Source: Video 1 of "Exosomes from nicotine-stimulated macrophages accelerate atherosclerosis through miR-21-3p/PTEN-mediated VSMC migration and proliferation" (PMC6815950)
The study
The authors ask whether nicotine changes the communication between macrophages and vascular smooth muscle cells (VSMCs) in atherosclerosis. They collect exosomes (small secreted vesicles) from mouse RAW264.7 macrophages grown with or without 10^-5 M nicotine for 48 h, and give them to a mouse VSMC line.

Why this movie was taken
It accompanies the experiments on how VSMCs and macrophage exosomes interact. Exosomes are labelled with the green membrane dye PKH67; the grey image appears to be transmitted light. The label "NM-Exos" means exosomes from nicotine-treated macrophages; it is printed in the last frame but not in the first. There is one panel. The red circle was added by the authors and is not explained. Scale bar 25 µm. The frame interval, total duration and time since exosome addition are not given, and no clock is printed. The caption says only "Video 1"; whether the whole file shows NM-Exos is unsure.

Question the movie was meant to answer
Where are the labelled exosomes relative to the VSMC, and how do their positions change over time, if at all?

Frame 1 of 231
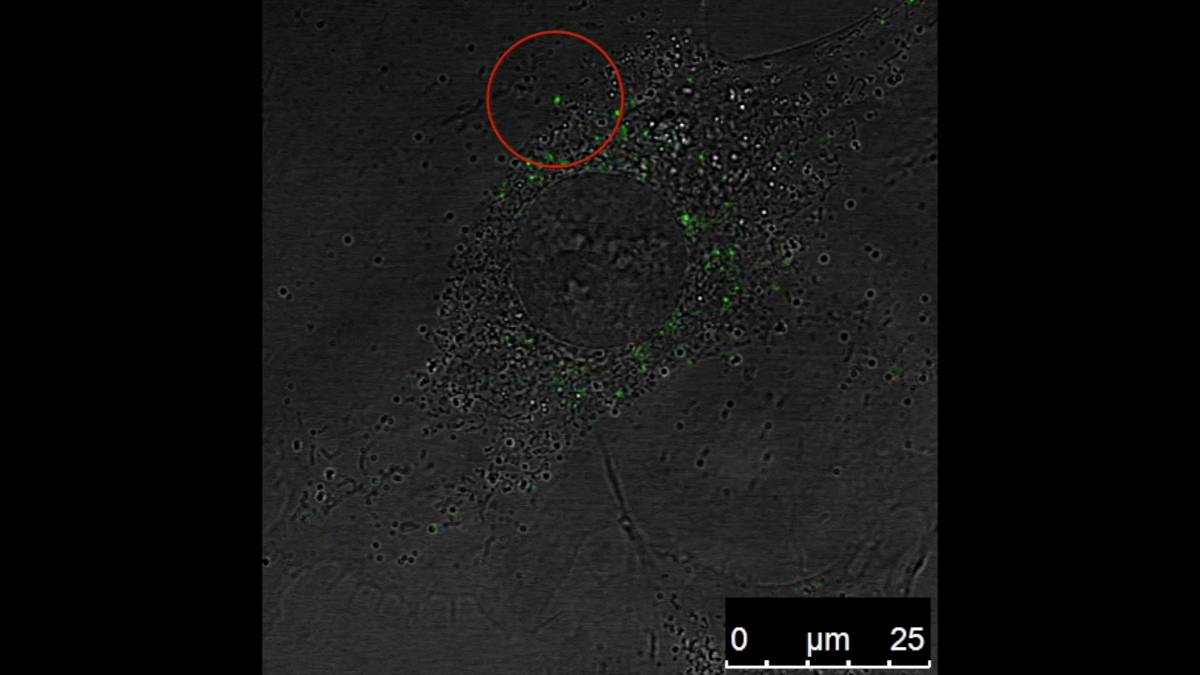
The system is a vascular smooth muscle cell exposed to macrophage exosomes, vesicles of roughly 30-150 nm that can carry proteins and RNAs between cells. In other cells, exosomes dock at the surface and either fuse there or, more often, enter by endocytosis; motors on microtubules then carry the endosomes toward the lysosome-rich region around the nucleus. PKH67 sits in the exosome membrane, so the movie can follow where that lipid label goes, though not whether cargo is released.

The cell is well spread, with a large oval nucleus, a thick, granule-packed cytoplasm around it and thin, sparsely granular margins. Much of the label has already gathered with this cell: PKH67 puncta are scattered among the perinuclear granules, with a bright one at the nuclear edge, and almost none lie over the nucleus. That pattern suggests uptake into endosomes before filming began, but one optical view cannot exclude vesicles stuck to the surface above or below. Each resolvable punctum may be an endosome holding several exosomes, or a dye aggregate, rather than one vesicle.

The authors circle a relatively isolated punctum outside the dense granular zone, probably over the thin cell margin. Whether it stays, wanders or travels inward is what later frames can test.

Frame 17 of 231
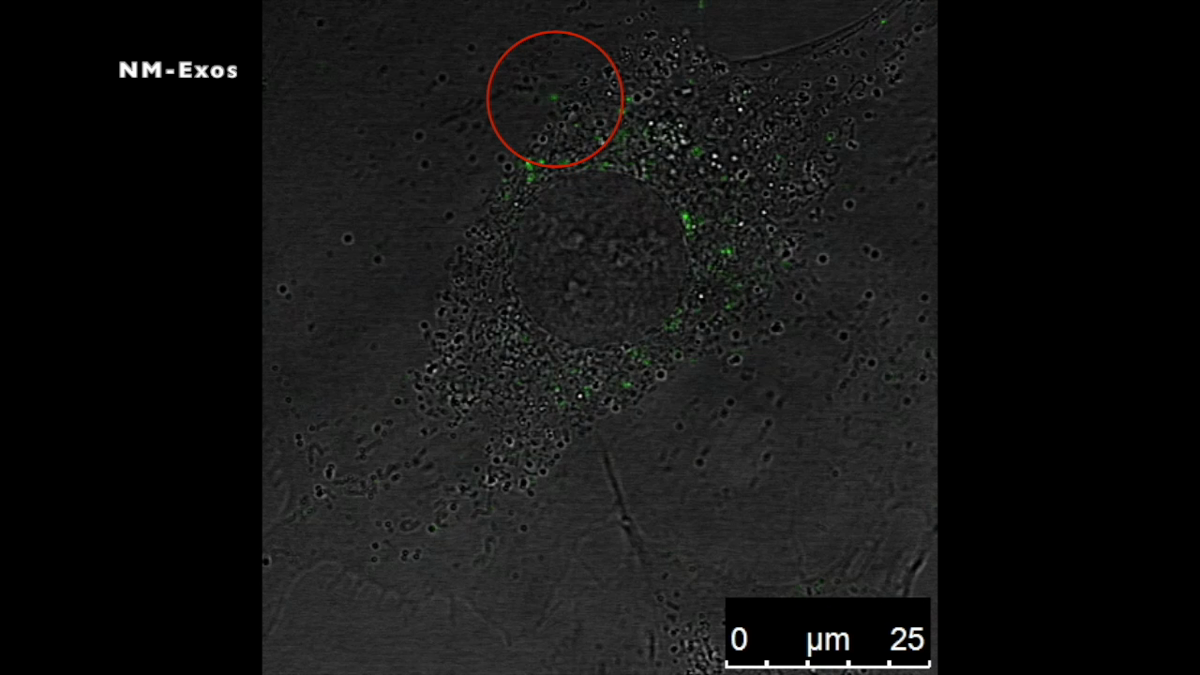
The smooth muscle cell is stirring its organelles locally, while its labelled compartments keep their overall distribution. Many granules around the nucleus have rearranged, yet several isolated ones outside the dense zone have hardly moved, so stage drift is not the explanation. Short motor-driven runs and jostling in a crowded cytoplasm probably both contribute.

PKH67 puncta flanking the nucleus change brightness and relative position, as expected if they share this endosome-rich cytoplasm, though surface-bound label is not excluded. The bright one at the nuclear edge persists, perhaps tethered or hemmed in, and the nucleus stays essentially free of label.

The circled punctum dims and shifts only about half a micrometre, with no approach to the nucleus. Because the nuclear-edge signal stays bright, a small change in depth is likelier than general bleaching; loss of dye cannot be ruled out. The NM-Exos label now shown identifies these as exosomes from nicotine-treated macrophages, but without a control nothing here can be attributed to nicotine.

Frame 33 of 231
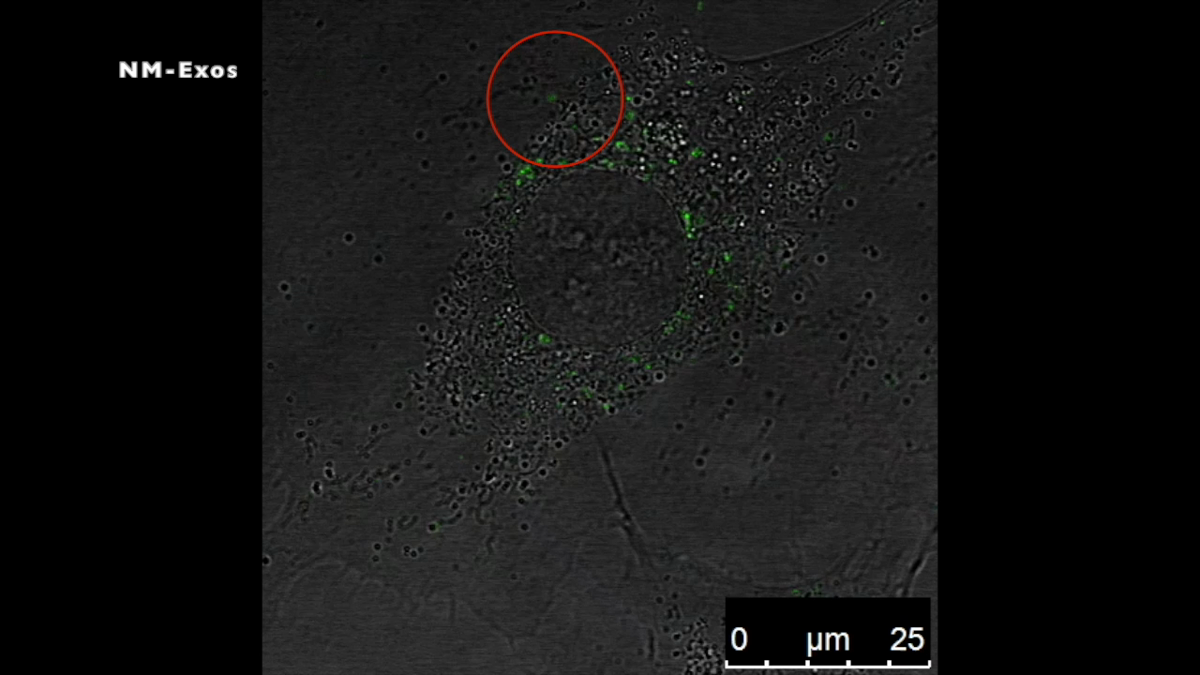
The smooth muscle cell keeps reshuffling labelled compartments around its nucleus, with no net shift of the whole population inward. The PKH67 signal at the nuclear edge, on the side facing the thickest cytoplasm, already held two spots strung along the envelope and now shows a third. A neighbouring endosome arriving or rising into focus, or one tubulating or dividing, could each produce this. On the opposite side of the nucleus, a bright punctum appears where label was sparse. Because the movie holds each image for several frames and then jumps, its route is unseen: it may have been carried in along microtubules or simply risen into focus. The same limit means motor-driven runs remain a guess.

The circled punctum stays faint and moves only about a third of a micrometre, while other puncta remain bright or brighten. That favours a locally confined vesicle slightly out of focus over general bleaching. Being tethered inside the thin margin or stuck to its surface would look alike. The nucleus still excludes label.

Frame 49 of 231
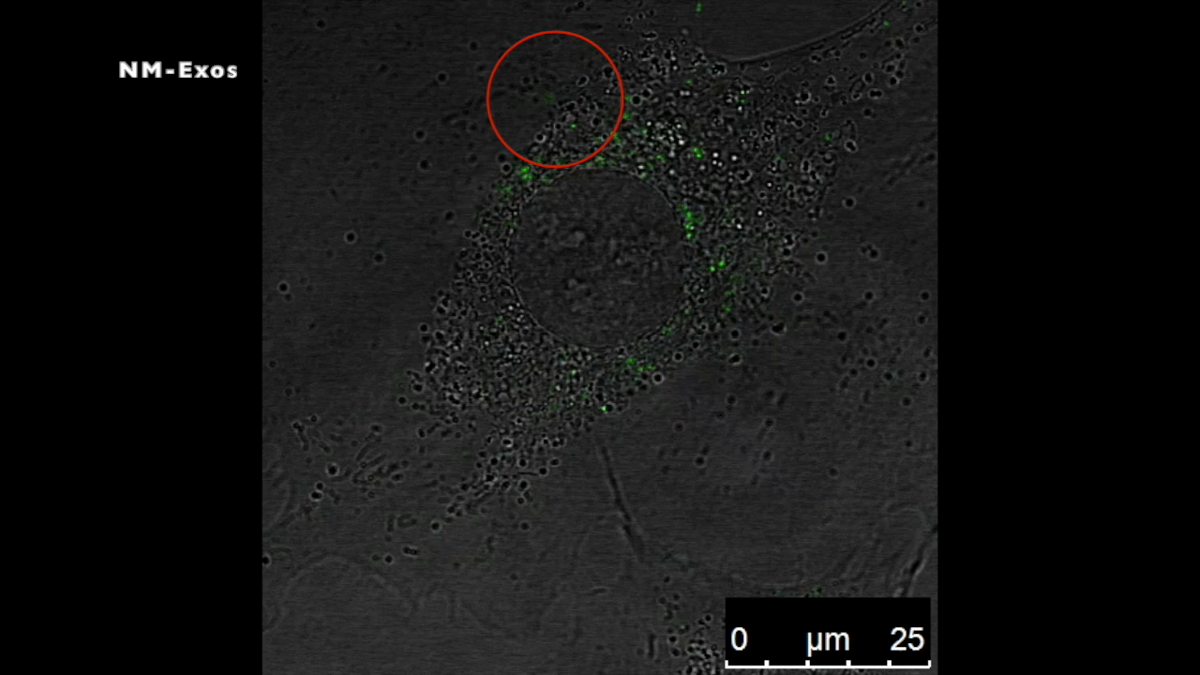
The smooth muscle cell keeps labelled compartments in local turnover around its nucleus, again without drawing the whole population inward. The spots strung along the envelope persist through both image changes, which fits endosomes held in one place better than a passing stream. Just outside them, one bright punctum takes two steps of about 1 µm and ends slightly nearer the nucleus, beside a weaker spot that had been there all along and now brightens. The resulting close pair is therefore two neighbours meeting rather than one endosome splitting. Short carried steps fit, though the route between images is unseen.

The punctum that had appeared on the opposite side of the nucleus is gone one image later, so it was a transient visitor to this optical plane, not the start of accumulation there.

The circled punctum is fainter but essentially unmoved, still consistent with tethering in or on the thin margin. A second PKH67 punctum inside the circle, among granules at the edge of the dense zone, becomes about twice as bright at a site where weak label already lay. A small rise into focus would explain that, so it cannot be counted as new uptake.

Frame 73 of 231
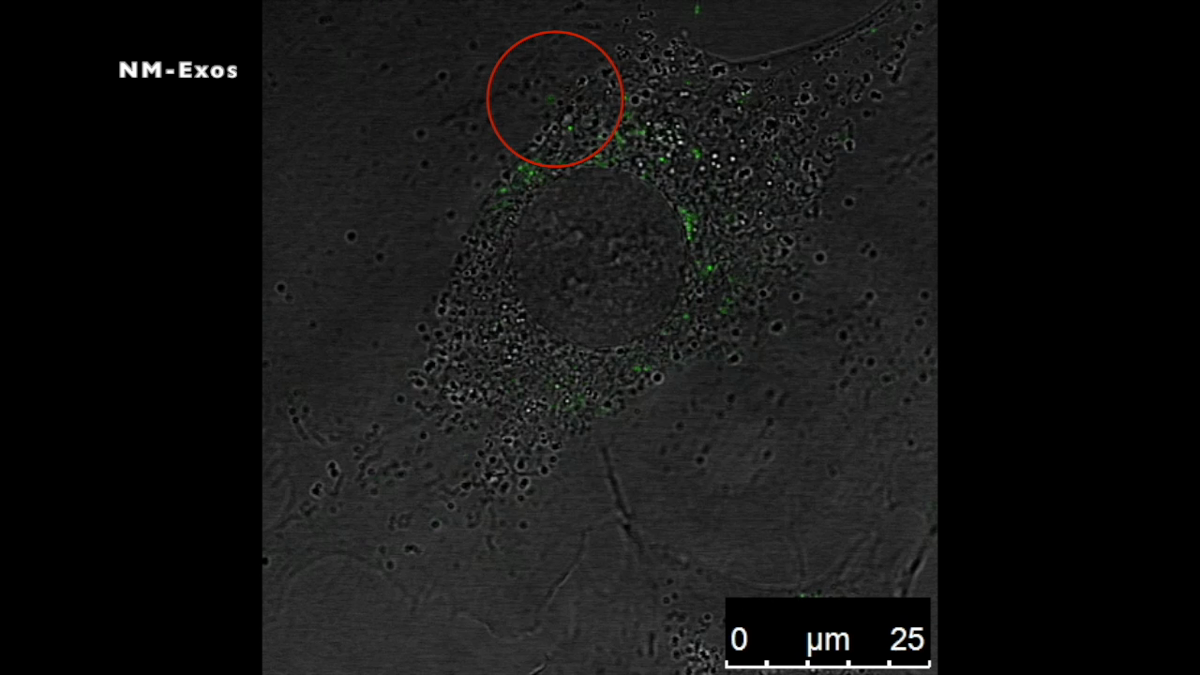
The smooth muscle cell holds much of its PKH67 label in a stable perinuclear compartment while individual puncta make small local moves. The nuclear-edge cluster lasts through three more image changes, strengthening the case for endosomes retained there. Just outside it, the outer member of the close pair closes the gap of about 1 µm to its inner neighbour, and the two become one compact spot. They may have fused, overlapped or lost one member from focus. If this is the punctum seen before, it has come about 2 µm closer to the nucleus since frame 33, the clearest inward movement so far; several steps the same way hint at transport but do not show a track.

The bright punctum at the cell's lower edge fades from view, leaving weaker label nearby. Thin lines, probably membrane edges or folds, appear over the flat margin only in the latest image, so a slight focus change may contribute to some dimming.

Both circled puncta persist, one essentially fixed and the other shifting about half a micrometre, which suggests confinement. The nucleus remains nearly free of label.

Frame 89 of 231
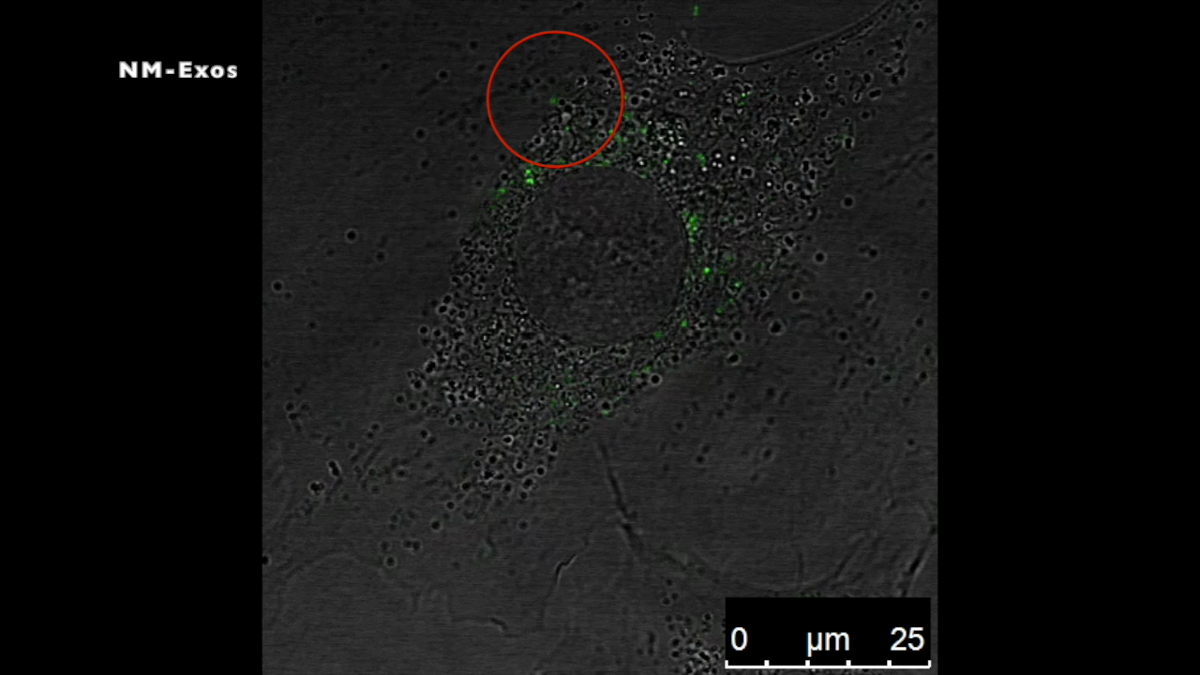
The smooth muscle cell continues to exchange labelled compartments locally around a persistent perinuclear store. The nuclear-edge cluster shortens from a strand along the envelope to a more compact patch, while the punctum just outside it creeps less than half a micrometre further in. Its inward movement has slowed but not reversed, as expected of an endosome settling near the envelope, although local jostling could do the same.

On the side of the nucleus nearest the circle, diffuse PKH67 label gives way to two bright, compact spots in the latest image. Endosomes may have clustered or fused there, but compartments rising into focus would look the same, and nearby granules also change.

Inside the circle, the outer punctum moves about 0.4 µm and is slightly brighter, which favours depth changes over irreversible bleaching. The second punctum dims over both image changes but is still present, about 0.4 µm from where it was, so it too remains confined. The nucleus still excludes label.

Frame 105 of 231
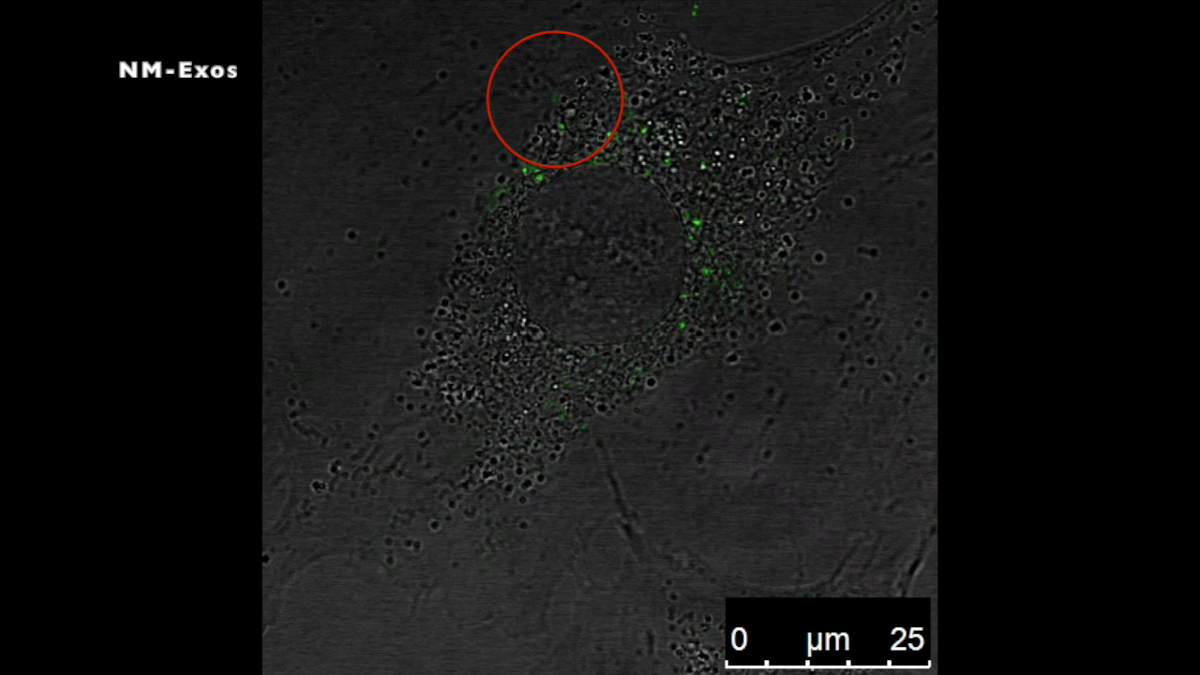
The smooth muscle cell keeps its labelled compartments close to the nucleus as they shift against one another, still without a net inward flow. The two PKH67 spots on the side nearest the circle survive both image changes, so they were not a momentary focus effect. They swing from lying one behind the other to a more oblique, wider pair, one member moving about 1 µm along the nuclear margin. Separate endosomes jostling or taking short motor-driven steps would fit, and their continued separation argues against the fusion I suggested earlier.

The nuclear-edge patch shrinks to one compact spot, and the punctum just outside it dims in place. Another along the envelope brightens without moving. Opposite changes at fixed sites favour small depth differences over uniform bleaching; the thin lines over the flat margin have also faded, consistent with a slight focus shift.

The outer circled punctum is fainter but moves under 0.5 µm. The second one, nearly 4 µm from it among the granules, brightens again after shifting about 0.7 µm sideways, parallel to the nuclear margin, so its earlier dimming was not loss of dye. The nucleus remains essentially label-free.

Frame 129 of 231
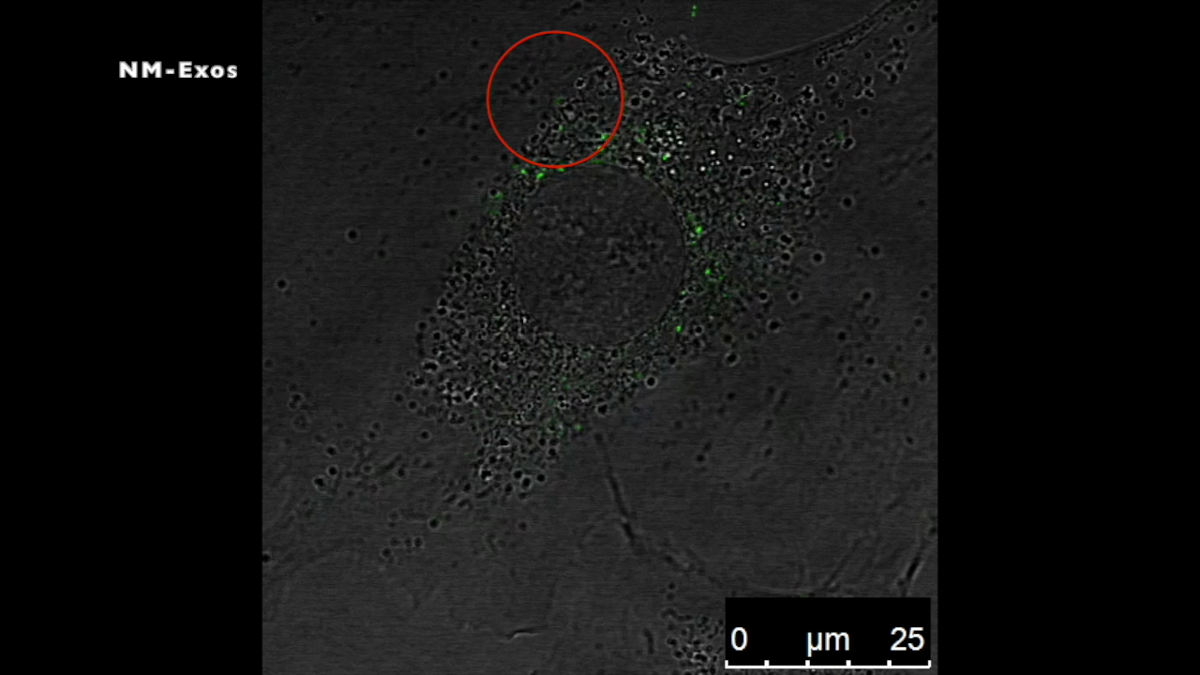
The smooth muscle cell retains its PKH67-labelled compartments beside the nucleus while small movements continue. The pair on the side nearest the circle survives three more image changes, still about 2 µm apart, and a third spot now lies beside it along the nuclear margin. Two long-lived, separate endosomes resting there fit best, and the third may be a neighbour or one risen into focus. The nuclear-edge compartment briefly breaks into weaker spots, then is compact again less than 1 µm away, so a lone change in its shape is poor evidence of fusion or fission.

A punctum farther out among the granules persists, then fades without visibly travelling inward. Many unlabelled granules lose their bright centres too, so a focus change may explain this better than degradation.

Both circled puncta dim. The outer one shifts about 0.6 µm, partly toward the nucleus, and the edge of the granular zone now abuts it; the second moves about 0.3 µm. Label brightens among granules at the circle's nuclear-side edge, but no path links it to either punctum, so this is not evidence of transport inward. The nucleus remains nearly label-free.

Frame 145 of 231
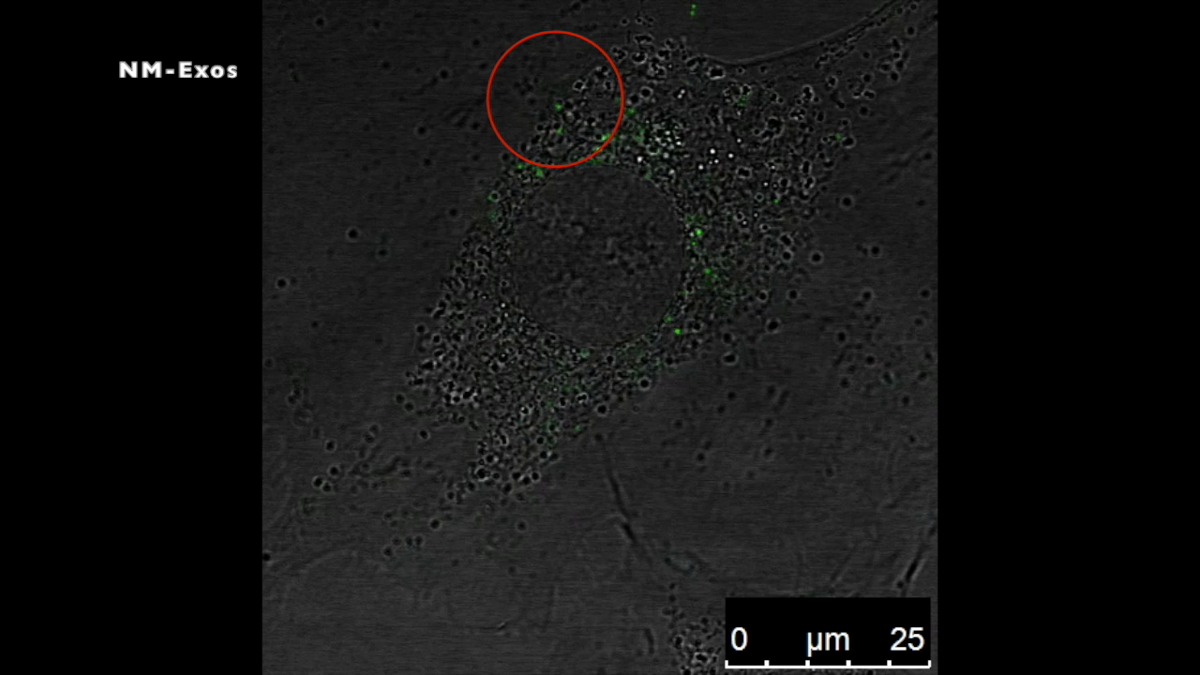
The smooth muscle cell still holds its PKH67 label around the nucleus, with small local moves and no inward flow of the whole population. The nuclear-edge compartment and the punctum further along the envelope both survive two image changes within about half a micrometre, as expected of retained endosomes. The pair nearest the circle dims but keeps its roughly 2 µm spacing, while the third spot beside it disappears after one image change, so it was probably a passing neighbour or brief focus effect.

Faint ring-like label outlines a few granules along the nuclear margin in the middle image, mostly fading in the next. This could be dye in the limiting membrane of larger endosomes or lysosomes, but it is near the resolution limit.

The outer circled punctum brightens again after two steps totalling about 0.6 µm toward the nucleus, small but in the same direction as its last move. Label across the cell falls by about a quarter in the latest image, while this punctum and the label beyond the cell's curved edge do not dim, so a depth change is likelier than bleaching alone. The nucleus remains nearly label-free.

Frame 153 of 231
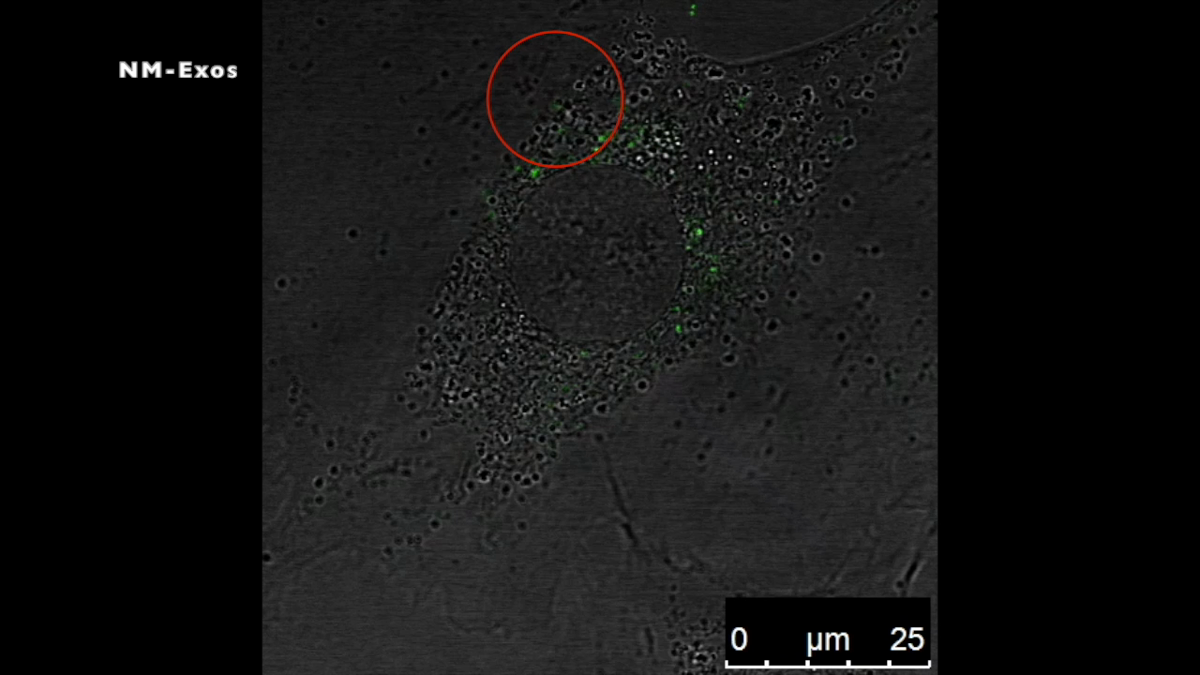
The smooth muscle cell makes one more small rearrangement of its labelled compartments, and the perinuclear store stays in place. Only one new image arrives in this interval, so each change is a before-and-after comparison with no visible route. The nuclear-edge compartment is essentially fixed, and the punctum further along the envelope shifts by no more than about half a micrometre. A nearby compartment lower on the same side turns from a compact spot into a short streak, with weaker label above it; overlapping endosomes or a tubule could look like this.

Near the circle, PKH67 brightens at two existing sites along the nuclear margin while the outer circled punctum dims almost in place. No punctum is seen crossing between them, so depth changes or local jostling explain this better than inward delivery. Granules in the cell's lower cytoplasm also rearrange, many of them unlabelled, so the stirring is not specific to exosome-bearing compartments. The nucleus remains nearly label-free.

